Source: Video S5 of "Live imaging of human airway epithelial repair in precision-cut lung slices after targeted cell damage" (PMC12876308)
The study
The authors use a femtosecond laser to destroy about ten neighbouring airway epithelial cells in living human lung slices (tumour-free tissue from tumour resections, cultured ex vivo without blood circulation), and film the tissue's response.

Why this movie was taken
Other movies used no immune cell label, so here one slice was live-stained before injury. Magenta is NucSpot Live 650, a nuclear stain; connective tissue also autofluoresces strongly when this stain is imaged. Cyan is PE-labelled anti-CD11b, a surface marker of immune cells such as macrophages and dendritic cells. Single panel after a title card: an airway with its lumen, confocal maximum projection of ±50 µm around the ablation plane, from before the laser to 10 h after; the clock is in hours. Intervals in the study were 10–60 min. The authors' circles mark debris of damaged cells (solid) and CD11b-labelled cells (dashed). The scale bar is printed as 100 µm, although the caption says 50 µm.

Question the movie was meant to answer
After a small laser injury, what do the damaged cells and any CD11b-labelled cells do over time, and where?

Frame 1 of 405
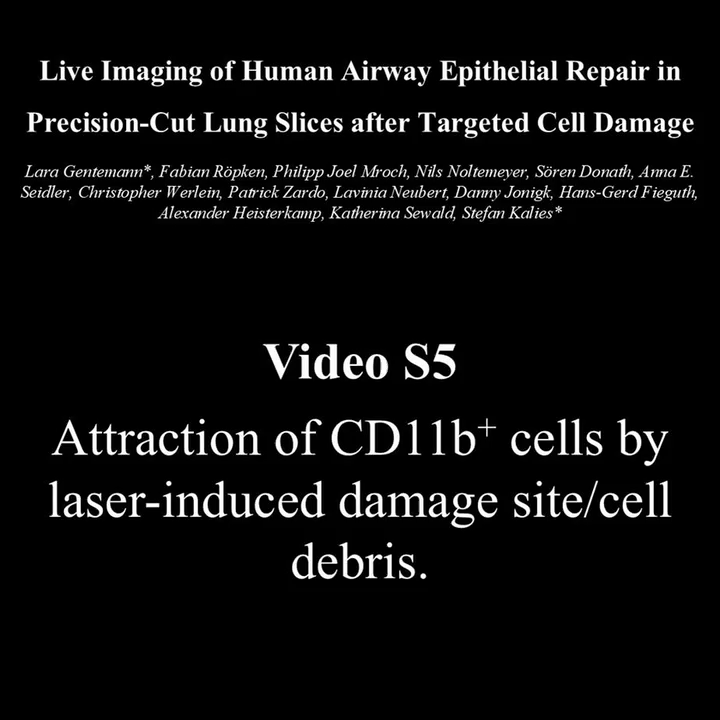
The human airway wall in this slice is lined by ciliated, secretory and basal cells, joined by tight and adherens junctions into a barrier between the lumen and the connective tissue beneath. Basal cells hold the sheet to its basement membrane and serve as its progenitors. Macrophages and dendritic cells live in and under the epithelium; many carry CD11b, the αM chain of an integrin that helps them adhere, migrate and engulf opsonised material. In other tissues, lysed cells spill ATP and other danger signals that draw such phagocytes within minutes to hours, while neighbouring epithelial cells spread or extrude the dead to close the gap.

The laser will kill about ten adjoining cells, testing how this wall handles the debris. With no blood flow, newly recruited monocytes or neutrophils cannot arrive from the circulation, so any CD11b-labelled cell that responds must already be in the slice.

This frame is only the title card, so it shows nothing yet of the tissue's state. Its word "attraction" is the authors' interpretation. Supporting it would take labelled cells moving toward the damage; signal merely appearing there could also be cells entering the imaged depth, or dying cells and debris binding antibody nonspecifically.

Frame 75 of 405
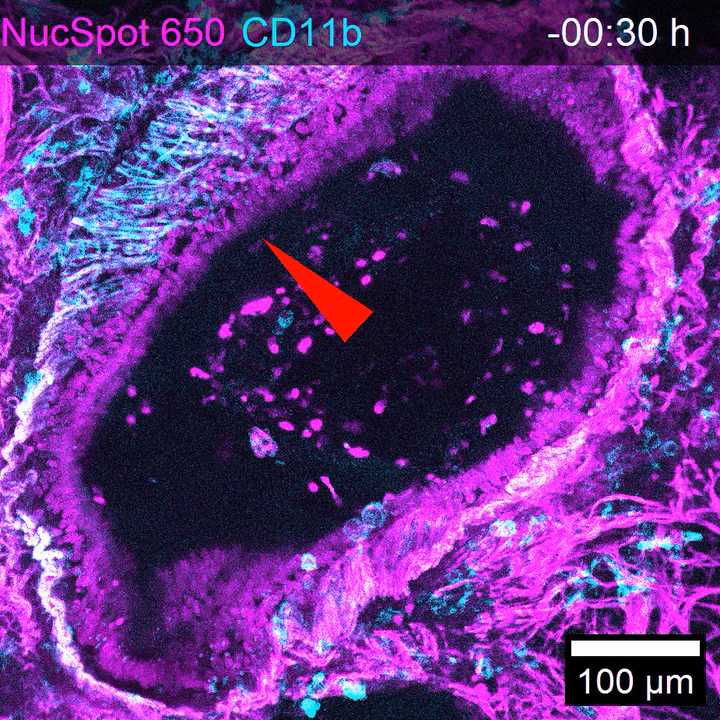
Half an hour before the laser fires, the airway epithelium forms a continuous, thick lining with closely packed nuclei, and no gap shows at the wall segment the arrow points to, presumably the target. The lumen already holds many compact, NucSpot-bright bodies, some irregular or fragmented. They are probably shed epithelial cells, dying leukocytes and debris from slicing or normal turnover, so loose material there cannot all be blamed on the laser later.

CD11b-labelled cells are also in place: a few rounded ones lie in the lumen, others sit at the epithelial surface across from the arrow, and more lie in the surrounding connective tissue. The luminal ones are plausibly airway macrophages, one of which carries mixed NucSpot and CD11b signal that could be its own nucleus or ingested debris. This gives the wound a local source of phagocytes without blood flow. The fibrous signal beneath the epithelium follows matrix fibres, so it is more likely autofluorescence or trapped antibody than cells.

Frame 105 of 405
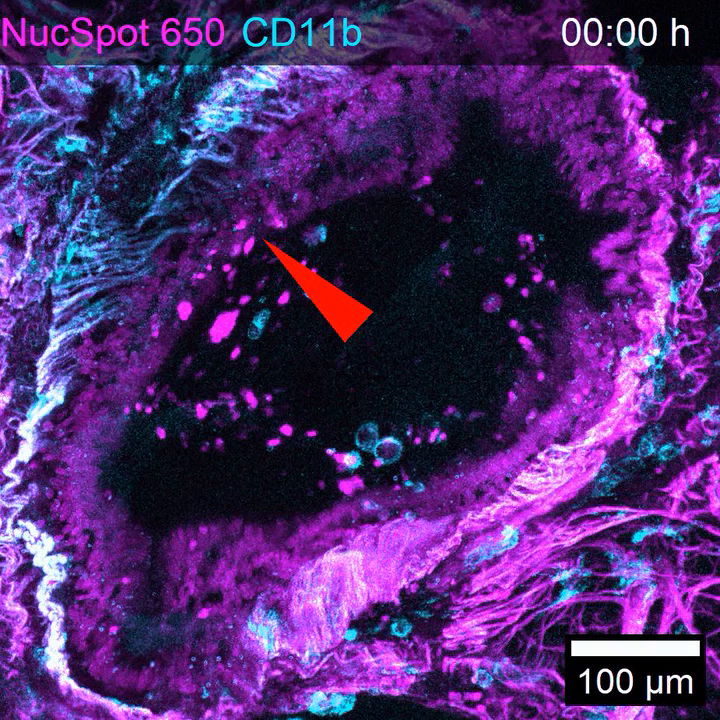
The clock now reads zero, the nominal time of the laser, but the wall shows no clear gap at the target. Several compact, NucSpot-bright bodies now lie along its luminal edge by the arrow tip. They could be condensed nuclei of freshly killed cells, since ruptured membranes let more dye reach the DNA, but similar debris was already loose in the lumen and may simply have drifted there.

The airway's outline has changed all round: the lumen looks narrower, the lining broader, and the underlying fibres rearranged even far from the target. That is too widespread for ten dead cells and probably reflects slice movement or a different imaged depth, though airway muscle contraction could contribute.

One large NucSpot-bright body and its CD11b-labelled neighbour shifted together, which favours passive displacement. Other CD11b-labelled cells, rounded with rim-like surface label, now cluster in the lumen near the opposite wall. None of this yet demonstrates attraction to the injury.

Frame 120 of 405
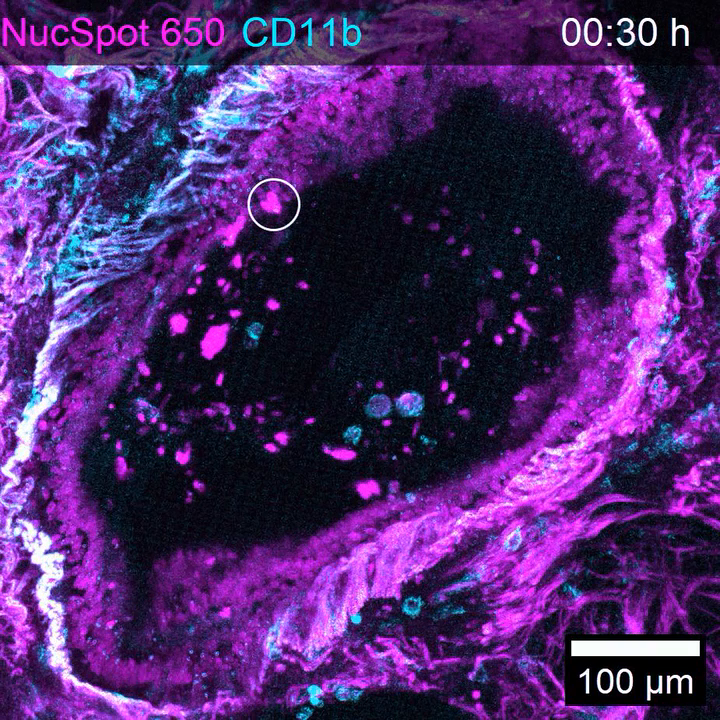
The laser-killed epithelial cells now appear as a compact, irregular NucSpot-bright clump at the luminal margin of the target wall, which the authors circle as damage debris. Lysed membranes admit more dye and dying chromatin condenses, so bright, merged nuclei fit recent death. A second bright mass lies just beside it along the wall, so the injury may extend past the circle, or older luminal debris may have settled there. The surrounding epithelium remains continuous, and whether neighbours are spreading or squeezing the dead cells out cannot be told yet.

No CD11b-labelled cell has reached the clump. The one nearest the target at time zero is no longer visible there; it probably drifted or left the imaged depth. The rounded pair near the opposite wall now sits farther into the lumen, but nearby debris has rearranged too, so this need not be crawling.

The lumen has widened again, supporting slice or focus movement over a wound response, though muscle relaxation remains possible.

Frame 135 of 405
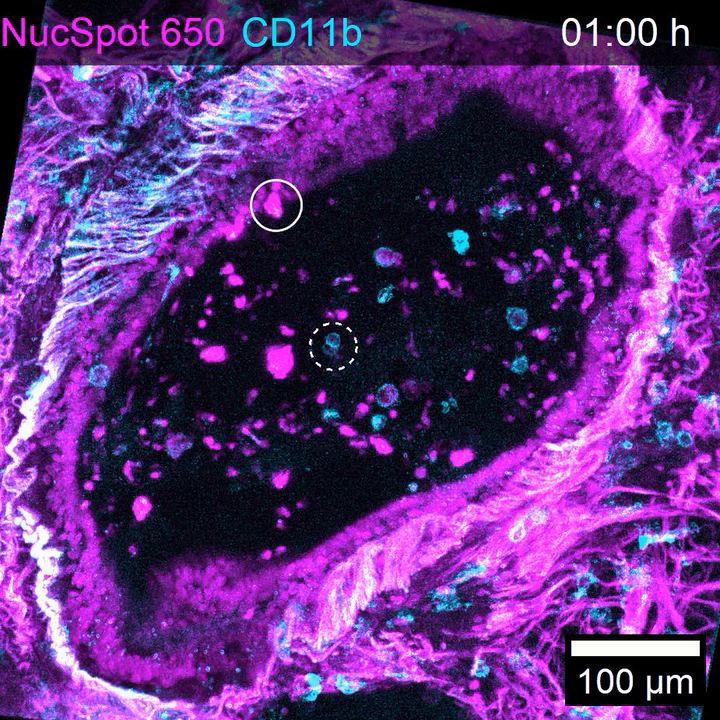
The dead cells remain lodged at the luminal edge of the target wall, neither shed nor cleared an hour after the laser. Their NucSpot-bright clump holds its place while loose luminal debris shifts around it, so it is probably still anchored to the epithelium. The adjoining bright mass stays put too, favouring damaged wall over settled debris.

Many more CD11b-labelled cells now occupy the lumen, but they are scattered, and none touches the clump. Because extra debris appeared with them, cells floating or shifting into the imaged depth explain this better than recruitment. The cell the authors now circle moved away from the wall along with its large NucSpot-bright neighbour and is no closer to the clump, so it was probably carried passively.

A stretched CD11b-labelled cell has become distinct at the epithelial surface, further along the injured side. Its shape suggests an adherent, possibly crawling macrophage or dendritic cell, though a fainter streak lay nearby before, so its arrival is uncertain.

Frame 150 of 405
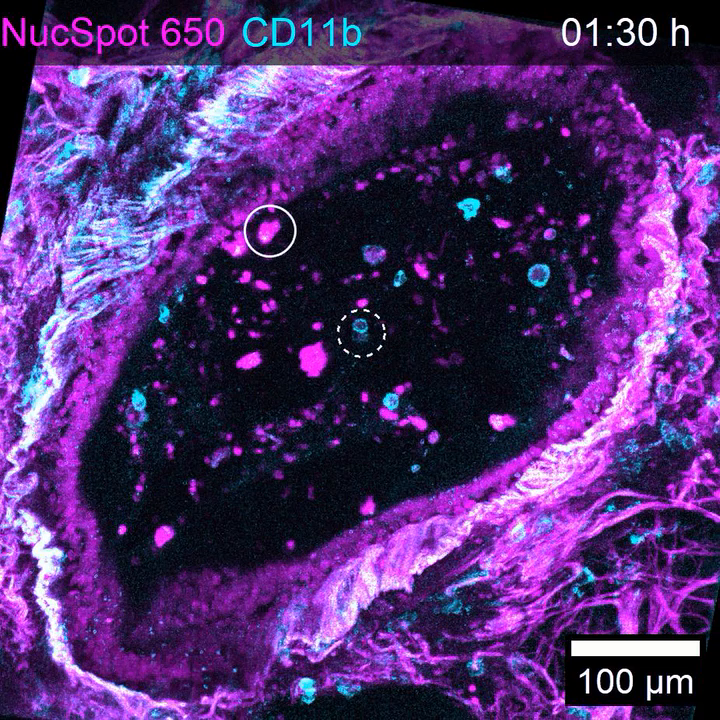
The dead epithelial cells remain undigested 90 minutes after the laser, but their NucSpot-bright clump now sits farther toward the lumen and looks more compact. It moved about 24 µm inward on the printed scale, more than the bright mass beside it, while the wall edge beyond the injured stretch hardly shifted. The wall is therefore probably pushing the clump out or letting it go, although no squeezing is resolved.

Behind it, a stretch of epithelium roughly 45 µm long now shows only about half the nuclear signal of its flanks, which was not so before the laser. This probably marks where cells were lost. A thin band of nuclei still lies over it, and no gap opens to the lumen.

The luminal cells and debris travelled together in a slow swirl. The circled CD11b-labelled cell kept company with the two large NucSpot-bright bodies, and contents on the far side moved in a different but coordinated direction. Inert debris sharing this motion argues for passive carriage, by luminal fluid or mucus or by tissue deformation, rather than chemotaxis.

The stretched CD11b-labelled cell, if it is the same one, has become compact and lies farther along the surface, no closer to the clump. No phagocyte touches the clump, and fewer fill the lumen, supporting changing depth over recruitment.

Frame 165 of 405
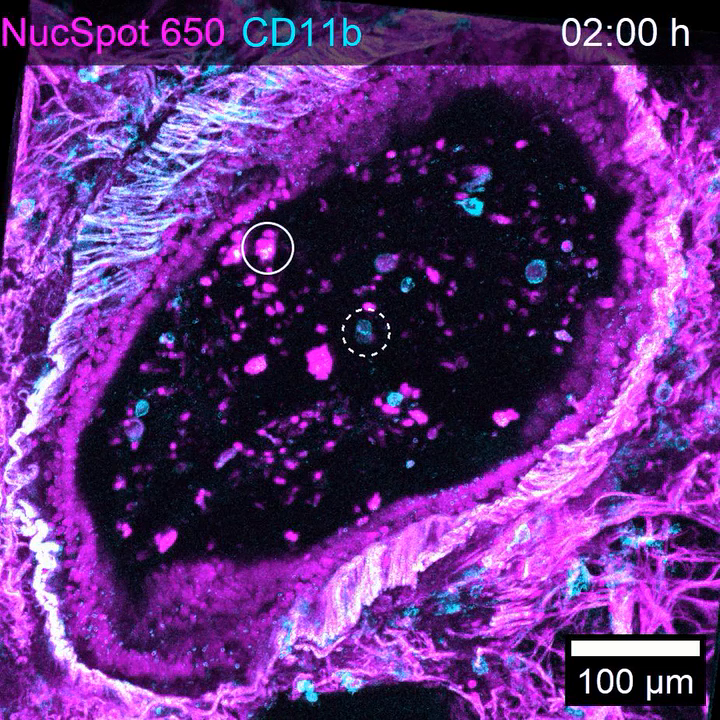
The dead epithelial cells are probably loosening from the wall two hours after the laser. Their NucSpot-bright clump again moved farther into the lumen than the mass beside it, and it now looks like several separate bodies instead of one compact piece. The surface behind it is covered by a continuous strip of NucSpot-bright nuclei, about 45 µm long on the printed scale, with the nucleus-poor patch of wall beneath. The strip could be surviving neighbours crowded over the lost cells, or damaged cells that took up more dye and stayed in place. A second step in the same direction strengthens the case for extrusion or detachment, although nuclei and matrix fibres look different all round the airway, so the imaged depth has probably changed again.

The luminal swirl has slowed. The circled CD11b-labelled cell moved only slightly, together with its two large NucSpot-bright neighbours, and remains about as far from the clump as before, with a dimmer, less distinct rim.

Far from the injury, an irregular CD11b-labelled cell changed outline, and an elongated labelled cell now lies close beside it, where a more distant one lay before. Nearby debris did not shift that way, so this could be crawling, or a different cell entering view. No phagocyte touches the clump.

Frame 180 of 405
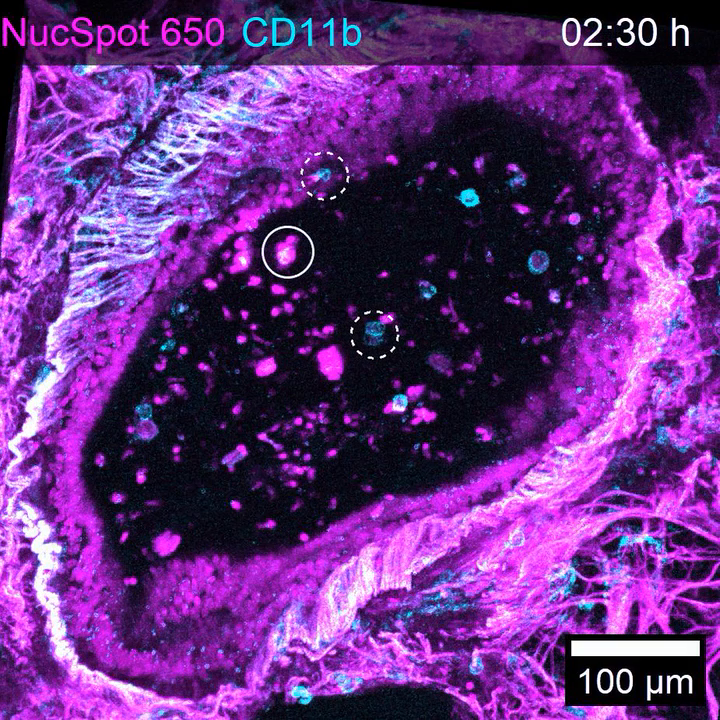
The dead epithelial cells are now coming away from the wall. The NucSpot-bright clump moved into the lumen about twice as far as the mass beside it, opening a dark gap between them. The circled CD11b-labelled cell and its two large NucSpot-bright neighbours also shifted together, but only by about as much as that mass, so carriage explains only part of the clump's step. A third step outward favours extrusion or loss of anchorage, though the frames cannot show whether neighbours are squeezing. The surface behind still shows no open gap, with the bright nuclear strip in place over the nucleus-poor patch.

A second CD11b-labelled cell, newly circled, has become visible on the injured side, a short way along from the clump. It lies inside the epithelium, roughly 10 µm below the luminal edge, in a small dark pocket with a NucSpot-bright body against it. It could be a resident macrophage or dendritic cell, or one entering the imaged depth; a single appearance does not show attraction.

Far from the injury, the irregular CD11b-labelled cell has rounded up and its elongated companion is no longer beside it, so their contact was brief or only apparent. No phagocyte touches the clump.

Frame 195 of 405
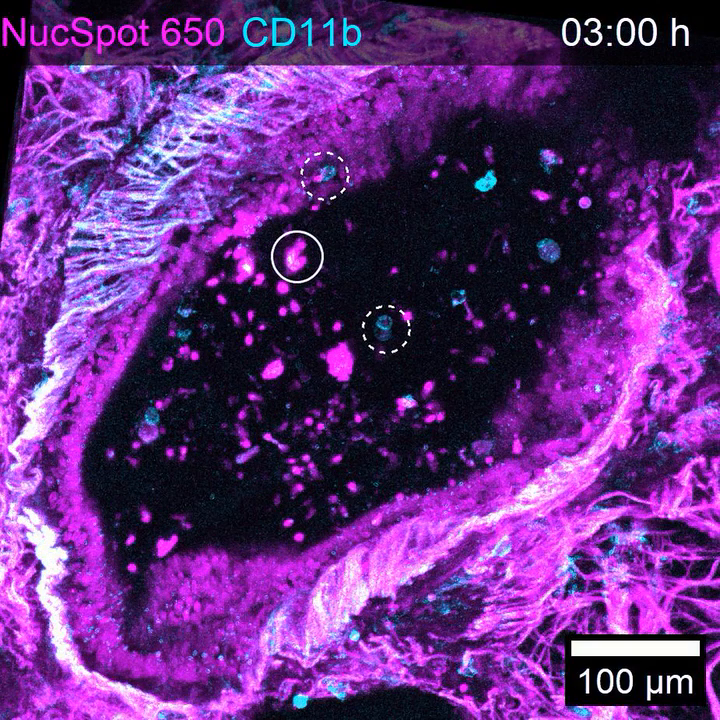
The outward release of the dead epithelial cells has paused, or at least cannot be separated from carriage. Their NucSpot-bright clump moved only about as far as the neighbouring mass and the two large luminal bodies, and the gap to that mass barely widened. The clump now looks bent and lobed, so it may be loosening internally or turning. The wall behind it remains continuous.

The circled CD11b-labelled cell in the epithelium stayed almost where it was, with a small NucSpot-bright body against it, perhaps its nucleus or a dead neighbour. It looks anchored or slow-moving and has not approached the clump. The circled luminal cell drifted along with nearby debris.

Far from the injury, the brightest CD11b-labelled cell changed from rounded to two-lobed while travelling with its surroundings, suggesting a live cell remodelling its shape, although rotation could look similar. Part of the wall there vanished from view, well away from the target, so it is probably tissue leaving the imaged depth rather than a spreading wound.

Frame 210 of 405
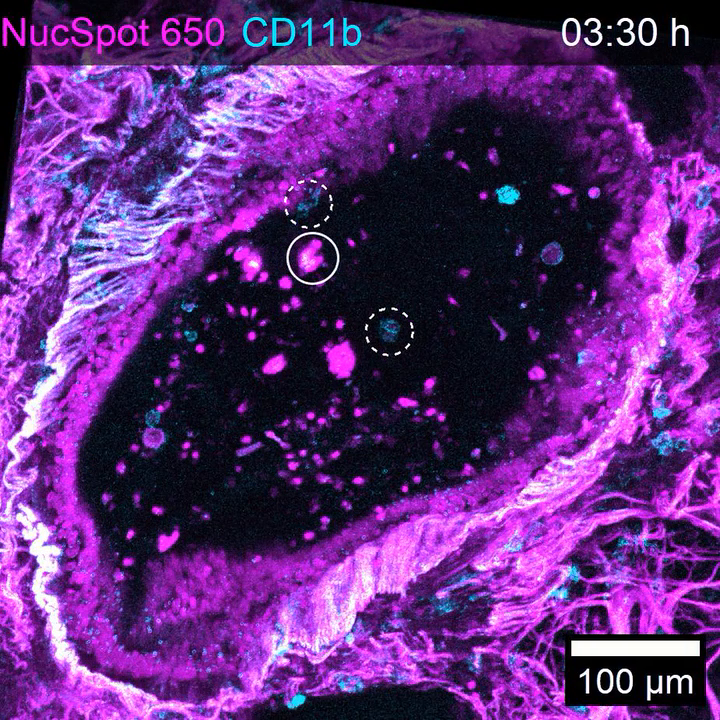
A CD11b-labelled cell has, for the first time, moved toward the dead epithelial cells. The cell circled at the injured wall left the epithelium and shifted along the luminal margin, about 30 µm on the printed scale, cutting its distance to the NucSpot-bright clump by roughly two-fifths. The clump, the mass beside it and the large luminal bodies moved less and in a different direction, so shared drift does not explain the step well. Its label is now fainter and more spread out, as in a flattened, crawling macrophage or dendritic cell. A NucSpot-bright body like the one that lay against it remains behind in the epithelium, so that body was probably a neighbour's nucleus or debris, not its own nucleus. A different cell entering view remains possible. One step suggests attraction, perhaps to signals from dying cells, but does not prove it. The cells do not touch.

The clump again moved farther into the lumen than the mass beside it, so its separation has resumed. The luminal circled cell barely moved.

Far from the injury, the missing wall is visible again, supporting a depth change, and the brightest CD11b-labelled cell has become compact again, fitting active remodelling or rotation.

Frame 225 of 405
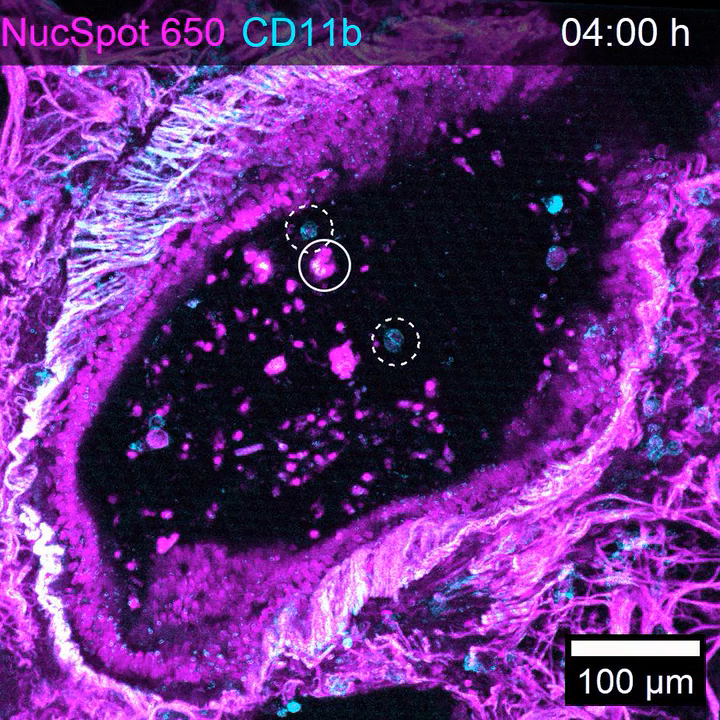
A CD11b-labelled cell is closing in on the dead epithelial cells for a second consecutive interval. The cell from the injured wall now lies in the lumen between the epithelium and the NucSpot-bright clump, having again cut the distance by about a third. It moved roughly twice as far as the clump and more directly inward, while the two large luminal bodies hardly moved, so common drift explains this poorly. This strengthens the case for directed migration, though local mucus flow or another cell entering view could look similar.

Its label has changed from faint and spread out to compact and rounded, as if it had released its hold on the wall. No clear contact or engulfment shows.

The clump moved almost in step with the mass beside it, so its separation has paused again, and the wall behind remains continuous.

The brightest CD11b-labelled cell, far away, moved farther from the injury, apparently with a small NucSpot-bright body, while the luminal circled cell drew no closer. Any attraction is therefore not shared by all labelled cells.

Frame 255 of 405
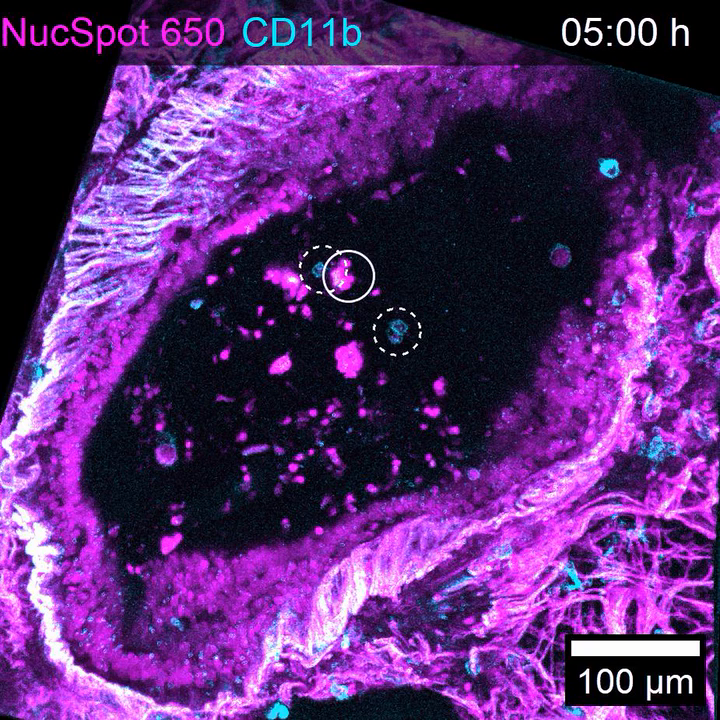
The CD11b-labelled cell from the injured wall has arrived beside the dead epithelial cells, in the gap between their NucSpot-bright clump and the neighbouring mass. It moved inward in both half-hours, nearly twice as far overall as the clump, while the two large luminal bodies barely moved. Its approach was essentially over by 4:30 h, with the centres about 20 µm apart on the printed scale; in the next half-hour it moved round the clump's flank without getting much nearer. A third successive approach, to 4:30 h, strengthens the case for migration toward cues from dying cells, though flow within mucus around the debris could still carry it. The two nearly touch, but the depth projection cannot prove contact, and the clump shows no sign of engulfment.

The neighbouring mass stretched and moved deeper into the lumen, partly closing its gap to the clump. It is therefore no longer a fixed wall reference, and may be injured tissue coming loose too.

The luminal circled cell spread briefly and turned, but it keeps the two adjoining rims it has shown since the laser. It may be a pair of cells rather than one cell changing shape, so its outline says little about crawling; it is nearer the clump mainly because the clump moved toward it. The brightest CD11b-labelled cell left its nearly stationary neighbour and reached the far wall, which favours active crawling, but away from the injury.

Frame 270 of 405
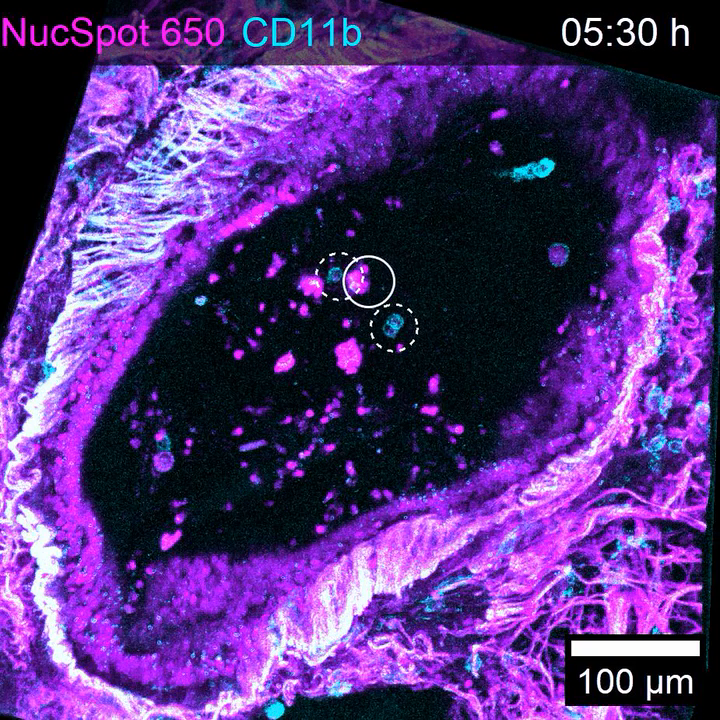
The CD11b-labelled cell from the injured wall has stopped gaining on the dead epithelial cells and now travels with them. It and the NucSpot-bright clump moved deeper into the lumen by about the same distance, while the two large luminal bodies barely shifted. The phagocyte may be adhering to the debris, or one strand of mucus may carry both. Their spacing hardly changed, and no engulfment shows.

The neighbouring mass has split: one part moved with the pair, while a smaller piece stayed nearer the wall, so this material is breaking up as it leaves. The epithelium behind remains continuous.

The brightest CD11b-labelled cell left the far wall, covered several cell lengths and stretched into a tapered shape, while its neighbour stayed put. This strongly suggests active crawling, although movement during the depth scan could exaggerate its length. It reversed its earlier retreat and is now nearer the debris, but one step cannot separate attraction from patrolling. The luminal circled cell barely moved; its gap shrank again mainly because the clump approached.

